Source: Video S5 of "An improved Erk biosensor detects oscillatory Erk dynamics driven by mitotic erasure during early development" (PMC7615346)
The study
The authors modify a kinase translocation reporter for the kinase ERK, aiming to make it respond to ERK and not to the cell-cycle kinase CDK1, and test it in cultured mouse cells, zebrafish and Drosophila.

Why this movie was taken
It tests the modified reporter, modERK-KTR, in a living Drosophila blastoderm embryo around nuclear cycles 13 to 14, when ERK is activated downstream of the receptor Torso. The reporter (Clover) and a histone marker (H2Av-mCherry in the text; labelled "H2B" in the frames) are supplied maternally from the nanos promoter. The reporter is designed to sit in the nucleus when ERK is inactive and in the cytoplasm when it is active. Rows: merge (apparently KTR green, histone magenta), KTR alone, histone alone. Left column appears to be a slice through the embryo centre, right column a surface view or projection; this is not stated. Confocal, 25°C, one time point every 3 min; clock 0 to 66 min. No scale bar.

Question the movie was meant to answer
Where along the embryo is the reporter nuclear or cytoplasmic, and does this change over time?

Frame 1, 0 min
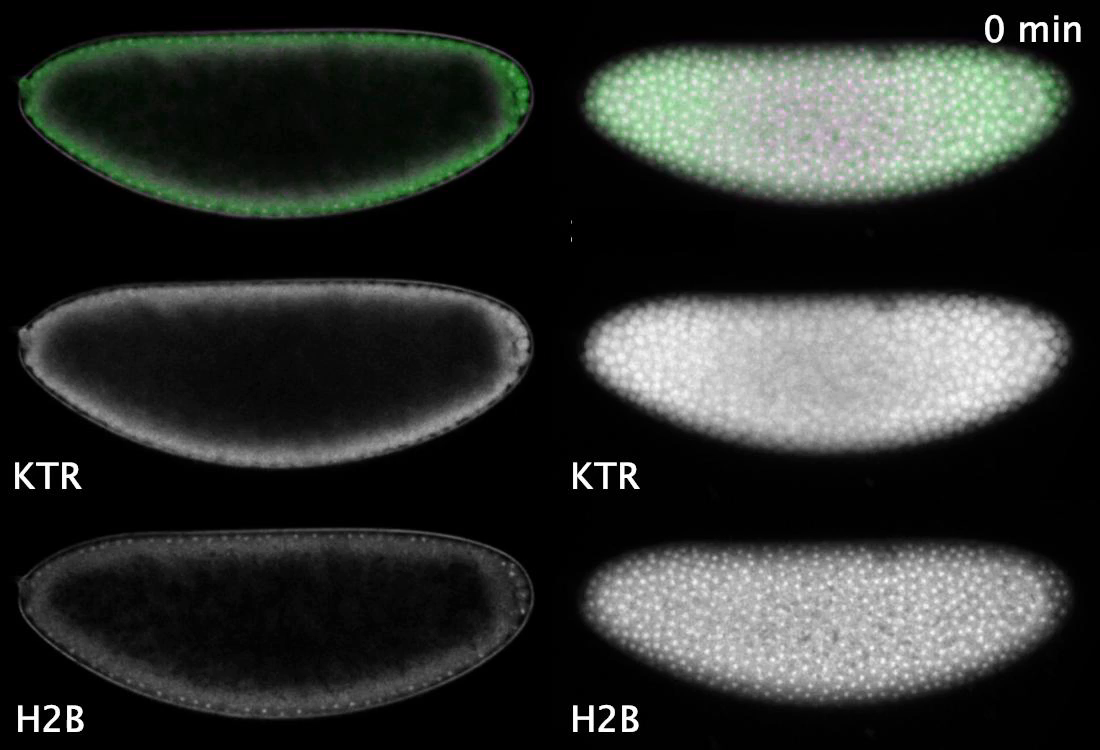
This is a syncytial blastoderm: nuclei share one cytoplasm in a layer beneath the egg membrane, around a yolky core. The posterior is probably to the right, where rounded bodies at the tip look like pole cells. From other work, the receptor Torso spans the whole surface, but its ligand is made active only at the two poles, so Ras, Raf and MEK switch on ERK there. ERK then relieves Capicua repression and turns on terminal genes such as *tailless*. Phosphorylation by ERK should drive modERK-KTR out of nuclei, so the test is whether polar nuclei lose reporter while those in the trunk keep it. Nuclear cycles challenge this, because CDK1 could mimic ERK, and any nuclear reporter spills out when the nuclear envelope opens in mitosis.

At present the embryo shows no terminal exclusion of the reporter. KTR instead forms rounded bright patches around the histone spots toward both ends, and is nearly diffuse mid-trunk. The small, compact histone spots suggest condensed chromatin, so the nuclei are probably in or just leaving mitosis. Divisions often sweep inward from the poles, and end nuclei may simply be refilling with reporter first. That makes this pattern a poor readout of ERK until interphase nuclei are clear.

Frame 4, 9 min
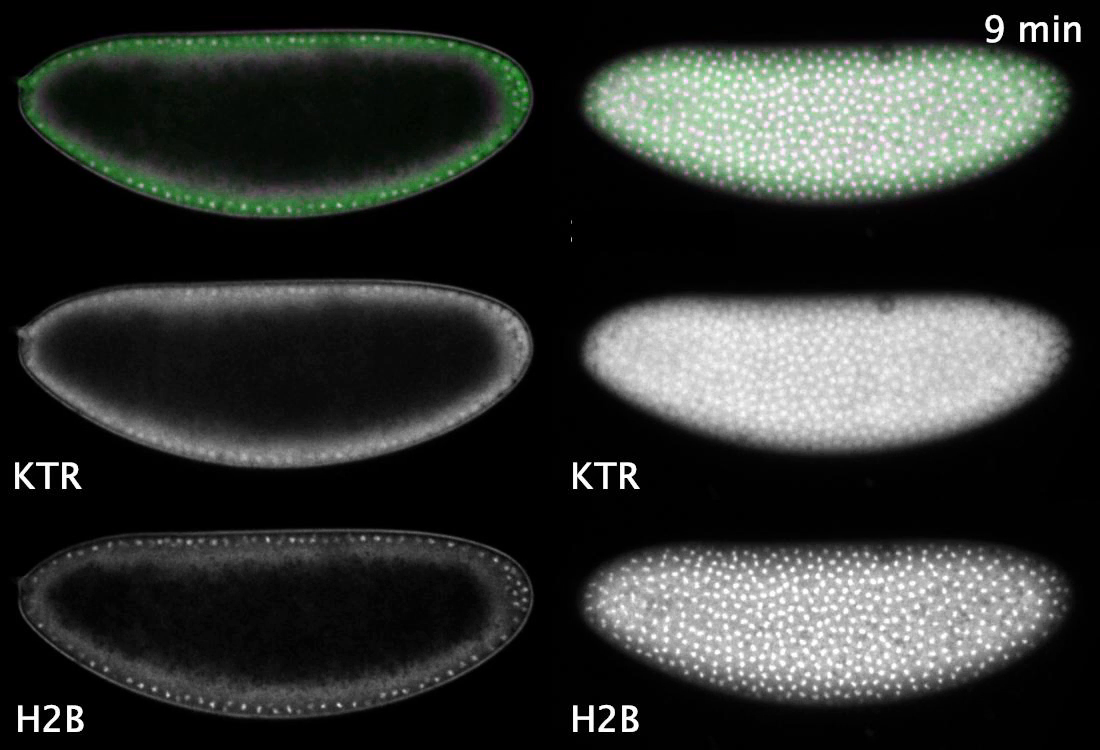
The nuclei run through a short syncytial interphase and enter the next mitosis from both ends, and the reporter follows those phases rather than a stable ERK pattern. The histone spots swell and brighten through 6 min, as expected when daughter nuclei decondense and import H2Av. By 9 min they are compact and sharp, and near the anterior tip many are elongated or paired, which marks anaphase there. Nuclear number has not yet risen.

Meanwhile trunk nuclei hold KTR at 3 min, while nuclei near the ends are almost level with their cytoplasm. By 6 min the trunk has lost that contrast and bright KTR patches sit on the nuclei at both ends. By 9 min the patches cover the condensed trunk nuclei and the ends have faded. The patches therefore probably mark reporter entering the nuclear and spindle region as envelopes become permeable, in a wave moving inward. Those at 0 min, around already separated daughters, fit re-import instead.

The bright trunk nuclei at 9 min are thus not evidence of inactive ERK, and the fading ends are not evidence of export. The trunk's loss of KTR just before mitosis could reflect residual CDK1 sensitivity. The level end nuclei at 3 min could be early Torso-driven export, but they are also ahead in the cycle.

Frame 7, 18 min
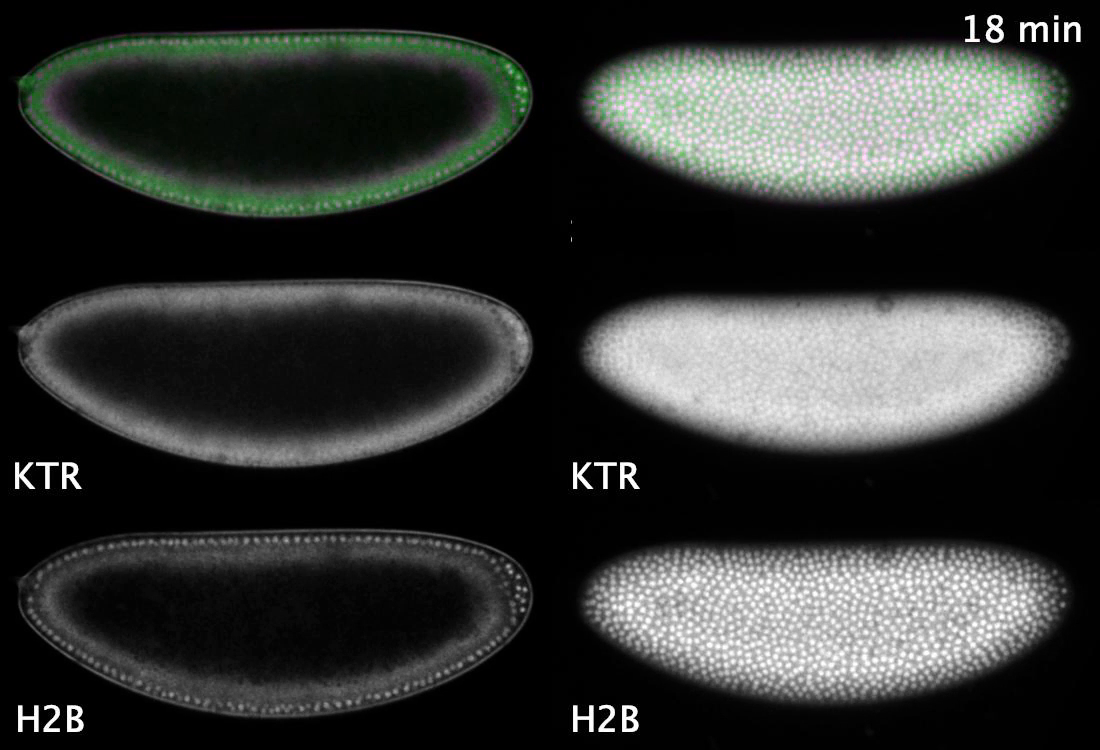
The nuclei have divided and entered a new interphase, and by its middle the first clear terminal pattern of reporter export appears. Between 9 and 12 min the histone spots become nearly twice as numerous and smaller, confirming the mitosis. They then swell through 18 min as daughter chromatin decondenses. About 10 min separates the two mitoses, which suits cycle 12, so these are probably cycle 13 nuclei.

At 12 min, nuclei toward both ends already hold KTR while the mid-trunk is diffuse and dimmer. That is opposite to Torso-driven export, and supports a division wave in which polar daughters rebuild their envelopes and import reporter first. Trunk nuclei catch up by 15 min, when the nuclei at the two tips are already level with their cytoplasm.

By 18 min the pattern has reversed: nuclei at both ends stand darker than the cytoplasm around them, forming a honeycomb over roughly the terminal fifth of the embryo, most strongly at the posterior, while trunk nuclei still hold KTR. Slow import cannot explain this, because the polar nuclei filled first and then emptied. ERK activated through Torso is the better explanation, although polar nuclei are also slightly further into interphase, so rising CDK1 activity could add to it.

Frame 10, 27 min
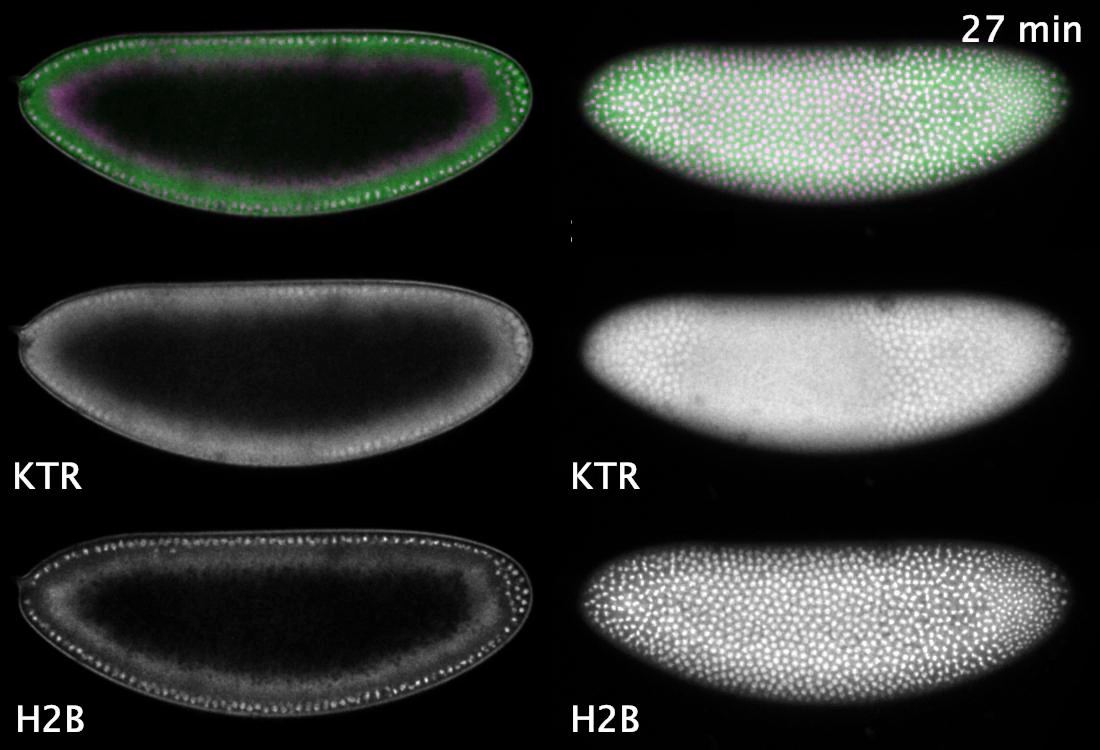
The nuclei deepen their terminal export of the reporter late in interphase, then enter another mitosis that sweeps inward from both ends, with the posterior ahead. At 21 min the KTR honeycomb is at its strongest: nuclei lining both poles are plainly dark in section and at the surface, while mid-trunk nuclei still hold slightly more KTR than their cytoplasm. That fits Torso-driven ERK activity. Trunk nuclei nevertheless fade to nearly level by 24 min, as they did before the previous division. A loss shared by the whole embryo just before mitosis is not terminal signalling; residual CDK1 sensitivity is one possible cause, and it may also make the polar domains look wider than ERK alone would.

Mitosis then erases the pattern. Bright KTR patches replace the honeycomb near the posterior at 24 min and near the anterior by 27 min, travelling inward with the condensed chromosomes. They probably mark reporter entering the spindle region as envelopes become permeable, not low ERK. By 27 min the posterior tip holds small, closely packed histone spots, probably separated daughter chromosomes. Next to them lie sharp, often bar-shaped figures, while mid-trunk nuclei are still round.

Fifteen to twenty minutes between divisions, longer than the previous cycle, fits cycle 13. H2Av, but not KTR, also forms a band along the yolk border, leaving paler cytoplasm just beneath the nuclei.

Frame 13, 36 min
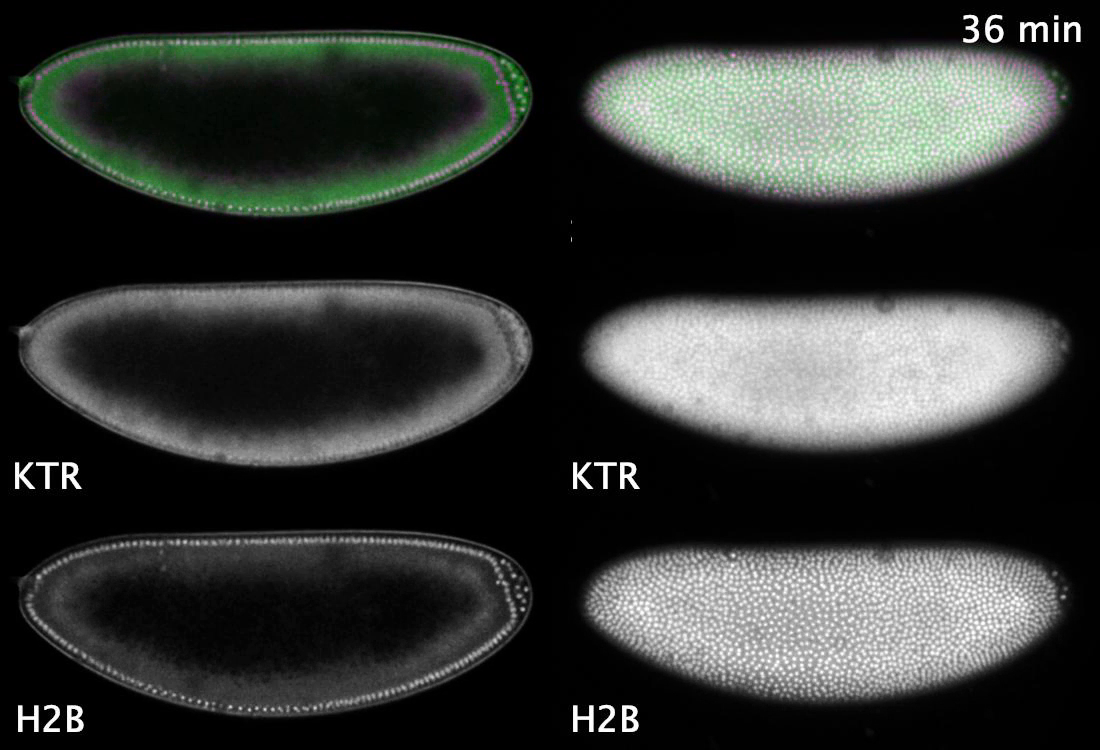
The mitotic wave finishes crossing the embryo, and terminal export of the reporter begins to return behind it. At 30 min trunk nuclei hold the bright KTR patches of open mitosis, while posterior nuclei have already divided. By 33 min only nuclei around mid-trunk show paired or elongated division figures, and by 36 min smaller, denser daughters fill the surface, nearly twice as many as before.

In the section at 36 min, nuclei lining both poles contain histone but relatively little KTR, whereas most trunk nuclei hold both. At the surface only the posterior nuclei are yet darker than their cytoplasm; the anterior ones are about level. Polar daughters rebuilt their envelopes first, so slow import should have left the trunk emptier. ERK activated through Torso is therefore the better explanation, and the same two regions exclude the reporter as before the division. The dim mid-trunk KTR fits late division. Pole cells, outside the posterior nuclei, still show KTR spots, so exclusion there is not uniform.

Mid-trunk divisions lie about 20 min apart, so this is probably entry into cycle 14. The H2Av band at the yolk border evens out during the mitosis, so it is not a one-way deposit.

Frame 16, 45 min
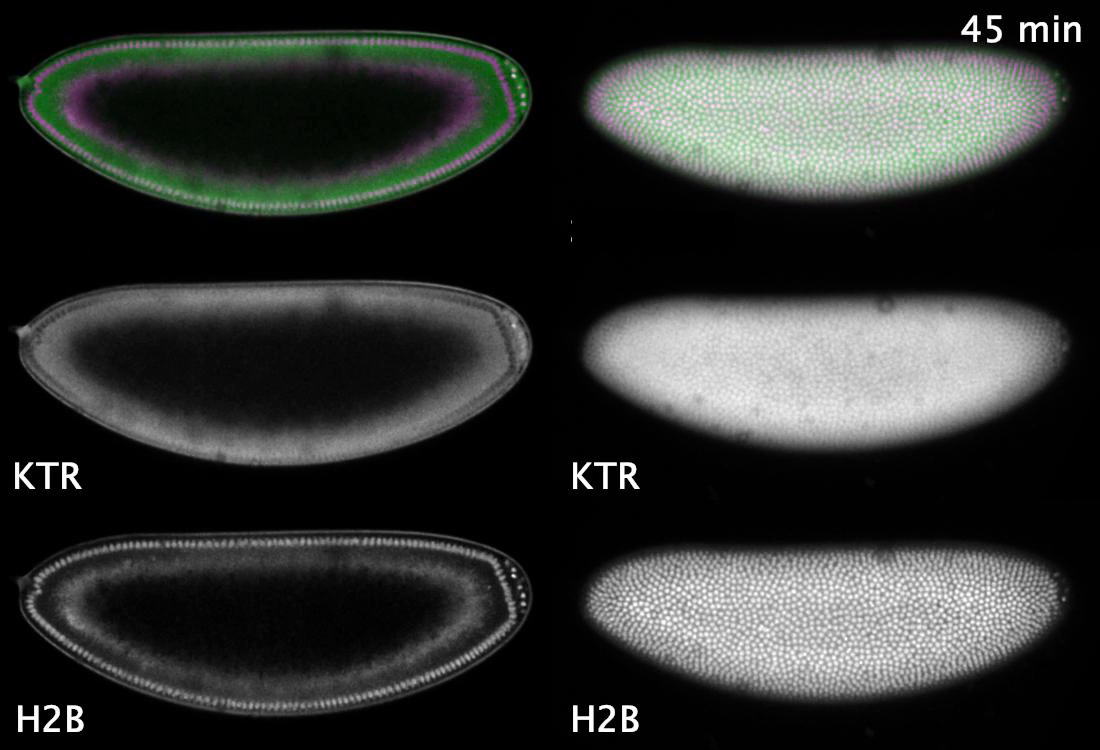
The nuclei settle into a shared interphase, and reporter export persists at both poles. By 39 min the late-dividing mid-trunk daughters have decondensed and match their neighbours. No further division follows by 45 min, and nuclei in the section begin to look taller than wide, which fits early cycle 14.

Polar nuclei now hold histone but stand darker than the cytoplasm in KTR, most clearly at the posterior, while trunk nuclei retain both; the anterior domain, level at 36 min, is darker by 39 to 45 min. With the mitotic lag largely gone, differences in nuclear age explain this poorly, so Torso-driven ERK is the stronger reading. Pole cells still show bright KTR spots beside the excluding nuclei; in other work, Germ cell-less promotes Torso degradation there, which could keep ERK low.

Meanwhile H2Av, but not KTR, again builds up in the cytoplasm bordering the yolk, as it did in the previous interphase before evening out at mitosis. Maternal H2Av is known to bind lipid droplets, which move inward in early cycle 14 (PMC6089599), so droplet transport is a likely cause now. Its earlier appearance suggests another contribution: in cycle 13, H2Av is known to pass from droplets into nearby nuclei (PMC6089599), which would deplete the cytoplasm beneath them.

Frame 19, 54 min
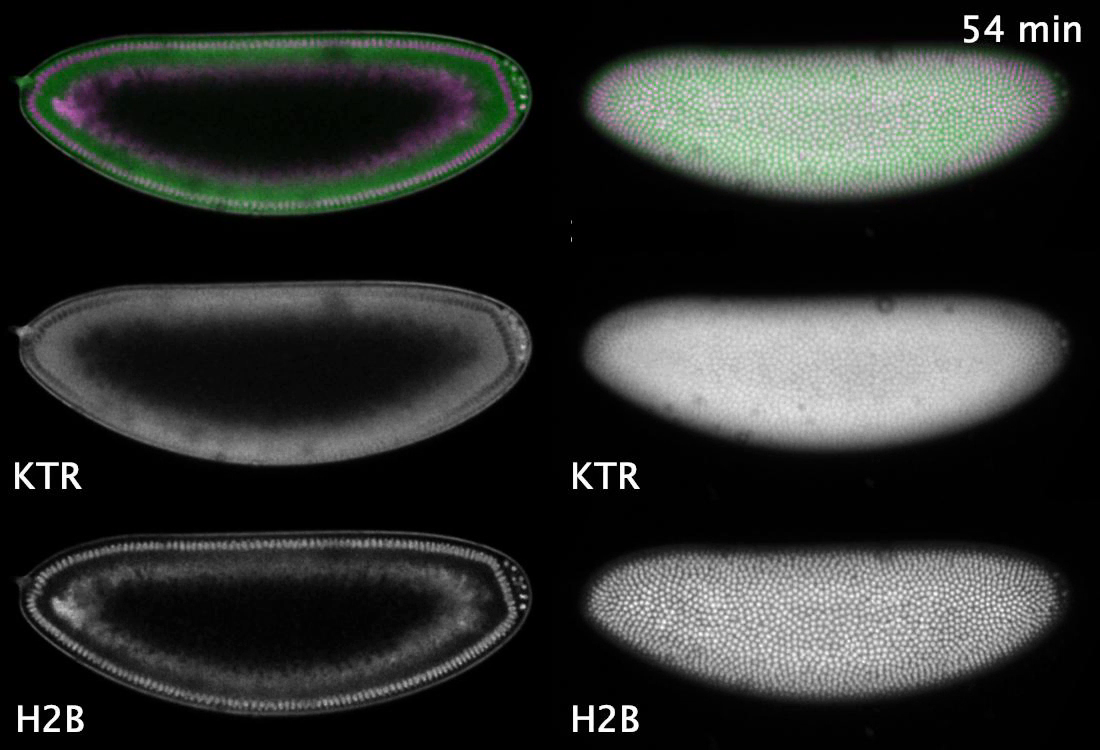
The embryo holds in a long interphase, and its polar ERK domains persist. Polar nuclei last divided about 25 min ago, longer than their previous interval of 15 to 20 min, yet no chromatin condenses, and nuclei in the section lengthen perpendicular to the surface. This strengthens the cycle 14 assignment, in which CDK1 is known to be held low by loss of its activator Cdc25.

Nuclei lining both poles still stand darker than their cytoplasm in KTR, while trunk nuclei retain it and show as faint bright dots in the surface view. The trunk dots do not fade out as they did late in the two earlier interphases, which supports linking that loss to approaching mitosis. With no mitosis approaching, CDK1 is a poor explanation for polar export, so sustained Torso-driven ERK fits best. The posterior edge stays about 16% of the embryo length from its pole; the anterior edge creeps slightly inward, from about 12 to 14%. Retention in the trunk looks modest, perhaps because its import and export are nearly balanced.

At the yolk border, H2Av becomes brighter, clumpier and more jagged, most near the anterior pole, with smaller clumps at the posterior by 48 to 51 min. KTR does not follow, consistent with continued inward transport of H2Av-bearing lipid droplets rather than bulk cytoplasmic flow alone.

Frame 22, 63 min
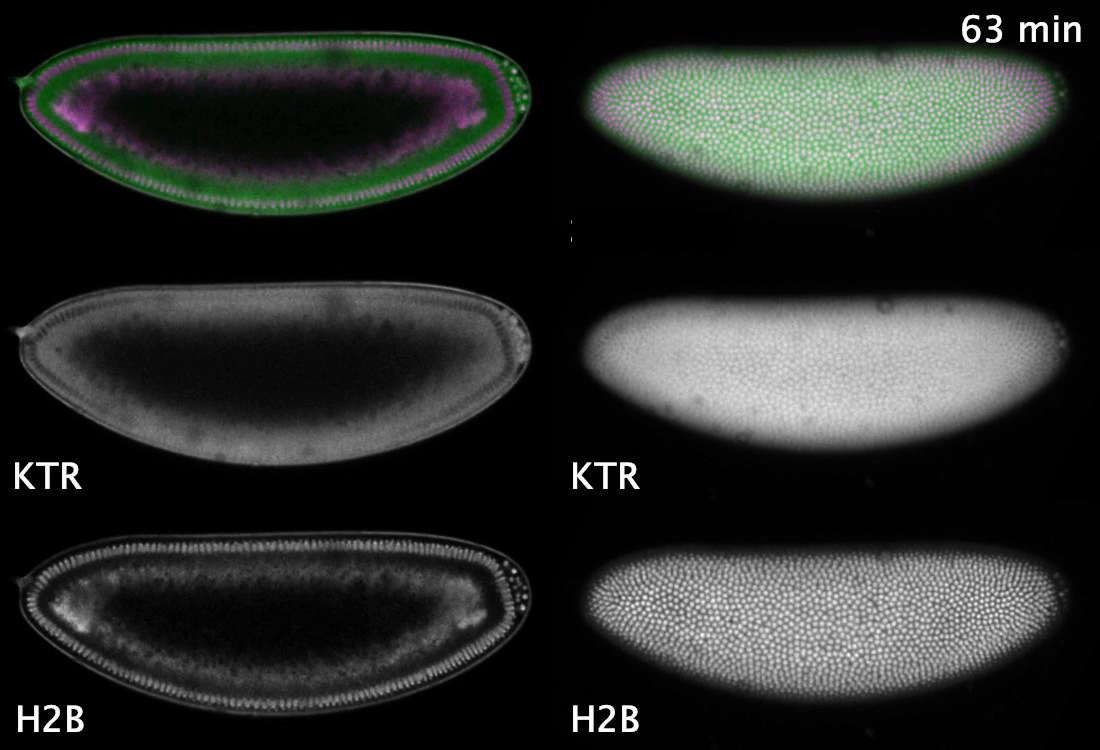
The embryo continues through the long cycle 14 interphase, keeping polar ERK on and trunk ERK low. Nuclei at both poles still stand darker than their cytoplasm in KTR while holding strong H2Av, and trunk nuclei remain faint bright KTR dots. I see no convincing shift in either boundary. Export maintained for over 25 min without chromatin condensation points to continuing ERK activation, acting faster than phosphatases can reset the reporter. In other work the Torso signal itself weakens by this stage while ERK activity is sustained (PMC12356409), so steady export need not mean steady receptor activity. No separate lateral band of export is visible, so there is no sign yet of the EGFR-driven ERK known to appear there around gastrulation.

Nuclei in the section are tall and tightly aligned, probably shaped by the microtubule baskets known to surround them during cellularization, although membranes are unlabelled here.

H2Av clumps persist at the yolk border near both poles while the cytoplasm beneath the nuclei grows paler. KTR still does not follow, which continues to favour droplet transport. The brightest pole-cell nuclei still coincide with KTR spots beside the dark somatic nuclei, so at least some pole cells appear to keep ERK low; others show no clear contrast.

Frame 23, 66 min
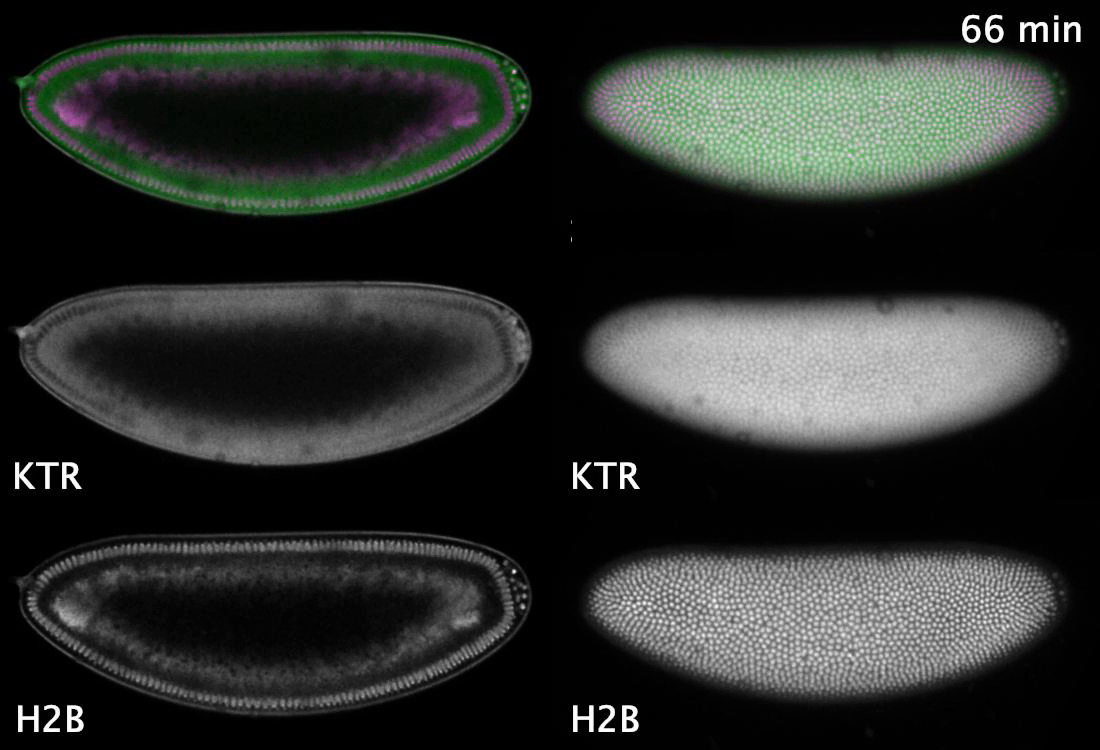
The embryo ends the movie with its pattern of polar ERK on and trunk ERK low essentially unchanged, and no nucleus condenses its chromatin. Nuclei lining both poles remain darker than their cytoplasm in KTR despite strong H2Av, while trunk nuclei at the surface still hold modestly more KTR than the cytoplasm around them. No lateral stripe of export appears.

Between these regions, the surface nuclei nearly match their cytoplasm in KTR, so the bright trunk dots fade out toward each end before dark nuclei appear. This fits graded ERK activity, probably because Torso ligand is trapped near the poles and active ERK declines inward, although curvature and blur could soften the boundary.

Across the movie, mitosis moved the reporter transiently even with CDK1 sensitivity reduced, since open envelopes release it regardless, and trunk nuclei also lost KTR shortly before each division. Polar export appeared in the cycle 13 interphase, was erased by mitosis and returned in cycle 14, where it held for half an hour with no division near. That return is the clearest ERK readout, though attributing it to Torso here rests on location and persistence, without a Torso-deficient embryo for comparison.

